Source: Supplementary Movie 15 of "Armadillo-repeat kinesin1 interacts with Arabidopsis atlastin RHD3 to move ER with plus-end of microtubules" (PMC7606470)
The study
The authors ask whether ARK1, a plant kinesin found at the growing (plus) ends of microtubules, and RHD3, an atlastin-type GTPase that fuses endoplasmic reticulum (ER) tubules, act together in shaping the ER network. They use Arabidopsis root hairs and tobacco leaf epidermal cells.

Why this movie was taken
It shows a leaf epidermal cell transiently expressing ARK1ΔARM-GFP, a version of ARK1 lacking the armadillo (ARM) domain, which is considered a cargo domain, together with mCherry-RHD3. ARK1ΔARM-GFP labels microtubule plus ends as comets, and also punctae on microtubules; it should be the green signal. mCherry-RHD3 marks the ER network and is enriched in punctae; it should be the red signal. The colours are inferred from the tags. A separate movie shows full-length ARK1-GFP. Single merged panel, 48 frames; the printed clock runs from 0 to 61 s, about 1.3 s per frame. No scale bar is visible in the two frames seen.

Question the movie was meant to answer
How do ARK1ΔARM-GFP comets move relative to mCherry-RHD3 and ER tubules over time?

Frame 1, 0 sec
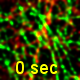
In this leaf epidermal cell, the outer cytoplasm is probably a thin layer pressed between plasma membrane and vacuole, so cortical microtubules and ER tubules lie almost in one plane and cross constantly. RHD3 sits in the ER membrane and fuses tubules into three-way junctions, while growing microtubules carry ARK1 at their plus ends. In plants, actin and myosin are known to drive most ER movement; the question here is whether microtubule ends also guide it. Removing the ARM domain tests whether ARK1 can still track plus ends yet lose a proposed link to RHD3 or other cargo.

At the start, ARK1ΔARM still binds microtubules: it forms beads strung along long, nearly parallel tracks, plus brighter short streaks and isolated spots. Some are probably plus-end comets, but only movement will separate these from punctae sitting on the lattice. RHD3 outlines an irregular mesh of ER tubules around ER-free gaps, with stronger patches along some strands. In the close-up, ARK1ΔARM lies beside or over the RHD3-rich strand in places, while many other beads have little RHD3. In such a crowded layer, overlap in one frame may be chance; shared movement would be stronger evidence of a link.

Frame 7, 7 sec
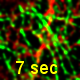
The ER rearranges within seconds while the microtubule array it crosses largely holds its layout. Left of the central crossing, the ER-free gap widens in the last few seconds as the tubule closing its lower side slides away or is lost; one plane cannot separate these. Just below, RHD3 becomes stronger along a thickened strand, through ER sliding, membrane gathering or RHD3 redistribution. Such rapid movement would fit actin-myosin activity, though actin is unlabelled here.

ARK1ΔARM keeps marking the long diagonal and parallel tracks, but its beads change spacing and brightness between frames, suggesting turnover or movement along microtubules. Plant microtubule ends typically grow about 0.1 µm per second, so comets should advance only slightly in 7 s, and I cannot follow one securely. One ARK1ΔARM-labelled microtubule stays beside and across the widening gap without a matching RHD3 tubule. That shows binding without obvious ER recruitment there, but one example cannot establish that losing the ARM domain is the cause.

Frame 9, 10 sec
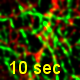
The ER gathers membrane into a compact three-way junction at the lower edge of the ER-free gap. RHD3 weakens at the upper end of the thick strand, where it was strong at 7 s, and fills a triangular node lower down whose arms run left, toward the central crossing, and downward. RHD3 is known to act at such junctions, but tension along the tubules and membrane flow could shape this node just as well; no fusion event is resolved.

ARK1ΔARM lies near this node as scattered spots, but no comet visibly leads a tubule there. On the microtubule crossing the gap, the upper segment holds its place while the lower part breaks into beads and fades, through ARK1ΔARM unbinding, depolymerisation or loss of focus. The central diagonal also changes from a near-continuous streak to separate spots beside RHD3, with an arc to its left. This is too abrupt for ordinary plus-end growth, so their closeness to RHD3 is not yet evidence of shared movement.

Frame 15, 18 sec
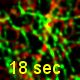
The ER redistributes its thickened membrane along an existing strand instead of holding it at one junction. The compact RHD3-rich node below the ER-free gap stretches toward the central crossing, thins to a tubule by 14 s, then resolves into two swellings. By 18 s the upper one is compact and strong and the lower one weaker, with ARK1ΔARM spots between them. Membrane flow or RHD3 clustering would explain this without fusion or fission, and no comet is seen leading it.

ARK1ΔARM signal on the microtubule crossing the gap recovers within about a second and is a continuous curve by 18 s. That makes depolymerisation an unlikely cause of its earlier fading; changing ARK1ΔARM occupancy or focus fits better. At the central crossing, an RHD3 puncta stays beside an ARK1ΔARM patch from about 15 to 18 s while an ER tubule arches away from it. They stay close but barely move, so this could be a shared anchoring site or mere crowding, and does not show co-transport.

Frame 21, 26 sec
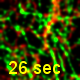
The ER builds one continuous thick strand through the central crossing. RHD3 fills the stretch between the crossing and the node below within about a second, and the strand above broadens from about 22 s. Membrane flow or bundling of neighbouring tubules is more likely than new tubule growth, since part of the path was already there. RHD3 stays strong beside the ARK1ΔARM patch, but from 20 s it belongs to this strand and is no longer a separate puncta. A short RHD3-labelled side branch just above is the steadier structure: its tip holds its place to 26 s next to a crossing ARK1ΔARM track. In other work, ER branches form and pause where ER meets cortical microtubules (PMC5216105), so this may be an anchor site.

At the far left, a short ARK1ΔARM streak behaves like a plus-end comet. Since about 4 s it has crept steadily along its microtubule by between two and three ER-tubule widths. No RHD3 tubule advances behind it; it is nearing an ER tubule already in its path.

Along the lower margin of the larger ER-free gap, ARK1ΔARM extends past its earlier end by 24 to 26 s without RHD3. This is probably too fast for growth, so binding to an existing microtubule or a focus change seems likelier.

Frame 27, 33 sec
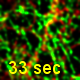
An ARK1ΔARM comet now emerges from the ER-covered part of the outermost lower-right microtubule and enters an ER-free area at about 31 to 33 s. The ER tubule it leaves behind stays where it is, so the plus end appears to move on without RHD3. On the far left, the earlier comet reaches the ER tubule and junction in its path, which were there before it.

The ER keeps passing membrane between its strands. RHD3 refills the weak link between the two swellings at about 28 to 29 s and fades there again by 33 s, so that link probably stayed connected and varied in membrane, RHD3 or focus. Further left, a small ER loop is open until 32 s and filled in at 33 s, but ARK1ΔARM signal is blurred across the whole field in that frame, so a focus shift or motion is likelier than closure.

At the crossing, RHD3 continues to line the small ER-free gap as an arc, with ARK1ΔARM along part of the same curve. This fits ER lying along a microtubule or a common barrier, without either pulling the other. ARK1ΔARM's streak beneath the larger gap breaks up from 27 s and signal appears abruptly on its other side at 33 s, again favouring changing occupancy or focus over comet growth.

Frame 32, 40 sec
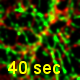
The outer lower-right ARK1ΔARM comet advances through ER-free cytoplasm, and no RHD3 tubule follows it. Between 33 and 40 s it moves by one to two ER-tubule widths with essentially no RHD3 at its tip, while the ER tubule behind stays put.

Meanwhile the ER shifts its tubules sideways around the crossing. RHD3's arc around the small ER-free gap thins as the gap widens rightward, and by 40 s RHD3 marks a compact junction at the gap's lower left. The strand below moves left, mostly at 39 to 40 s, onto the curved microtubule bordering the larger gap, where RHD3 and ARK1ΔARM now overlap. The microtubule was already there and no comet leads the strand, so the ER probably slid or was pulled onto it; whether ARK1ΔARM helps hold it there is untested.

Further down, RHD3 gathers into a broad patch at 37 s, divides into swellings around small gaps at 39 s, and thins by 40 s, consistent with a short-lived membrane pile-up. A small open ER loop is visible nearby at 37 to 39 s.

A round ARK1ΔARM puncta sits beside the left-hand ER junction, where the earlier left comet arrived. It creeps forward only slightly, so it is probably that comet slowed at the junction; the junction does not move with it.

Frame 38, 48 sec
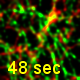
The ER draws a loose meshwork into one thick strand across the central crossing. RHD3 spreads as a broad mesh through and below the crossing at 42 to 44 s, then condenses into a single strand by 45 to 46 s. At 48 s RHD3 and ARK1ΔARM overlap most in the widened upper part, while the stretch below has thinned and begun to swing back to the right. ARK1ΔARM forms a bright band along this path at 44 s, but its signal brightens and blurs over the whole field in that frame, so the band is not evidence that ARK1ΔARM arrives first or recruits RHD3. The ER was already there, so bundling or membrane flow beside microtubules fits better than a comet pulling out a tubule.

The outer lower-right comet gives the clearer test. It keeps advancing between 41 and 48 s through cytoplasm with no RHD3, and the nearest ER tubule stays behind.

Further down and to the left, ER tubules surround a rounded gap at 45 to 46 s, with ARK1ΔARM along part of its rim at 45 s. By 48 s an RHD3-rich node with a descending tubule occupies this area; fusion or sliding could produce it.

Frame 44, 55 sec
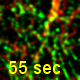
The ER spreads its thickened membrane away from the crossing, up the same strand. RHD3 roughly doubles at the strand's far end between 50 and 52 s and stays broad there, while the lower edge of the thickening withdraws from below the crossing and the part at the crossing weakens only modestly. The strongest ARK1ΔARM overlap remains near the crossing. Since membrane moves up the strand without that patch, membrane flow or actin-myosin pulling fits better than co-transport with ARK1ΔARM.

Below the crossing, the strand has swung back to the right by 50 s, so the larger gap regains its width. RHD3 and ARK1ΔARM then trace a slender strand to a lower node. To the left of that node, RHD3 condenses into a patch at about 52 s, then spreads into tubules around a gap by 55 s. At 55 s one slender ER tubule appears across the larger gap from this side, with no ARK1ΔARM comet at its end.

Right of the crossing, an ARK1ΔARM spot flares inside an ER-free gap at 55 s, too briefly to call a stable puncta. On the outermost lower-right microtubule, the ARK1ΔARM comet continues its slow advance and RHD3 remains absent from its tip.

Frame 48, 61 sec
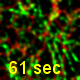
The ER divides the larger gap with a new tubule. The slender RHD3 tubule first seen at 55 s forms a bridge by 58 s, from the RHD3-rich patch on the left to the junction below the crossing. It lies across the gap microtubule, not along it, and no ARK1ΔARM comet is seen leading it, so actin-driven extension, sliding or entry into focus all remain possible. The link from that patch to the lower node, faint at 55 s, is stronger again at 57 s and then bends around a small gap.

The thick strand narrows as RHD3 thins at and below the crossing by 58 s, and a slender tubule beside the neighbouring ER-free gap stays visible from 58 to 61 s, perhaps as bundled tubules separate. The ARK1ΔARM spot inside that gap is gone by 57 s.

On the outermost lower-right microtubule, the ARK1ΔARM comet ends its run. Since 33 s it has advanced by between two and three ER-tubule widths at a nearly steady pace, with no RHD3 at its tip and the ER tubule behind it unmoved. Nearby, RHD3 runs alongside existing tracks.

Overall, ARK1ΔARM still tracks a plus end without an ER tubule following it. Whether losing the ARM domain causes this requires comparison with full-length ARK1.

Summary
In this leaf cell's outer cytoplasm, a fast-changing ER network, marked by RHD3, lies across a slower microtubule array marked by ARK1ΔARM. At 5 to 10 s, an ER tubule shifts or is lost, an ER-free gap widens, and membrane gathers into a compact three-way junction. By 18 s that node has stretched into two swellings, and by 20 to 26 s a thick ER strand runs through the central crossing and curves around a smaller gap. At 39 to 40 s the strand below slides left, then swings back by 50 s. Membrane condenses into a thick strand through the crossing at 45 to 48 s, spreads along it by 52 s, and thins by 61 s. At 55 to 58 s a new ER tubule bridges the larger gap. Actin and myosin probably drive much of this, as known in plants (PMC5216105), but actin is unlabelled. ARK1ΔARM stays on long microtubule tracks throughout, and at least two of its streaks advance steadily like plus-end comets. This fits microtubule binding and plus-end tracking without the ARM domain.

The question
The best comet moves without RHD3. On the outermost lower-right microtubule, ARK1ΔARM leaves an ER-covered stretch at about 31 to 33 s and advances by between two and three ER-tubule widths by 61 s. RHD3 at its tip stays at background, and the ER tubule behind it does not move. A second comet, at the far left from about 4 s, creeps toward an ER tubule that was already there, and no RHD3 tubule grows behind it. In the authors' companion movie of full-length ARK1-GFP, a comet moving at nearly the same image speed carries strong RHD3 at its tip as an ER tubule extends. That contrast fits a need for the ARM domain, but it compares one clear comet in each movie, without scale bars. Overlap elsewhere here is common but mostly stationary, as expected in a crowded layer. The new tubule at 55 to 58 s has no comet at its end, so ER tubules can also extend or slide without one. More comets, tracked in the same way, are needed to establish cause.

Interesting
1. The ER spreads a thickening along an existing strand (48 to 53 s) while the ARK1ΔARM overlap stays near the crossing. It could be a membrane wave, tubule bundling or a small sheet pulled by myosin. I am moderately sure of the spread, not its cause. Filming a luminal ER marker with actin, with and without latrunculin B, would test this.

2. A short ER side branch beside an ARK1ΔARM track keeps its tip in place from at least 20 to 44 s while the strand it joins is remodelled. It may be an ER anchor at a microtubule, since ER branches are known to form and pause at such crossings (PMC5216105). Confidence is good for its persistence, low for its cause. Oryzalin and a marker of ER-plasma membrane contacts would help.

3. A small gap right of the crossing stays almost free of ER from about 15 s to the end, apart from a brief crossing near 50 s, while the surrounding ER changes. An organelle or a microtubule-bounded corral could exclude ER; the cause is uncertain. Organelle markers would help.

4. ARK1ΔARM fades and returns on the microtubule crossing the larger gap (10 to 18 s), faster than regrowth would usually allow. Occupancy may fluctuate on a lasting microtubule, but focal drift is a serious alternative, so confidence is low to moderate. A tubulin marker, z-stacks and FRAP (fluorescence recovery after photobleaching) would separate them.

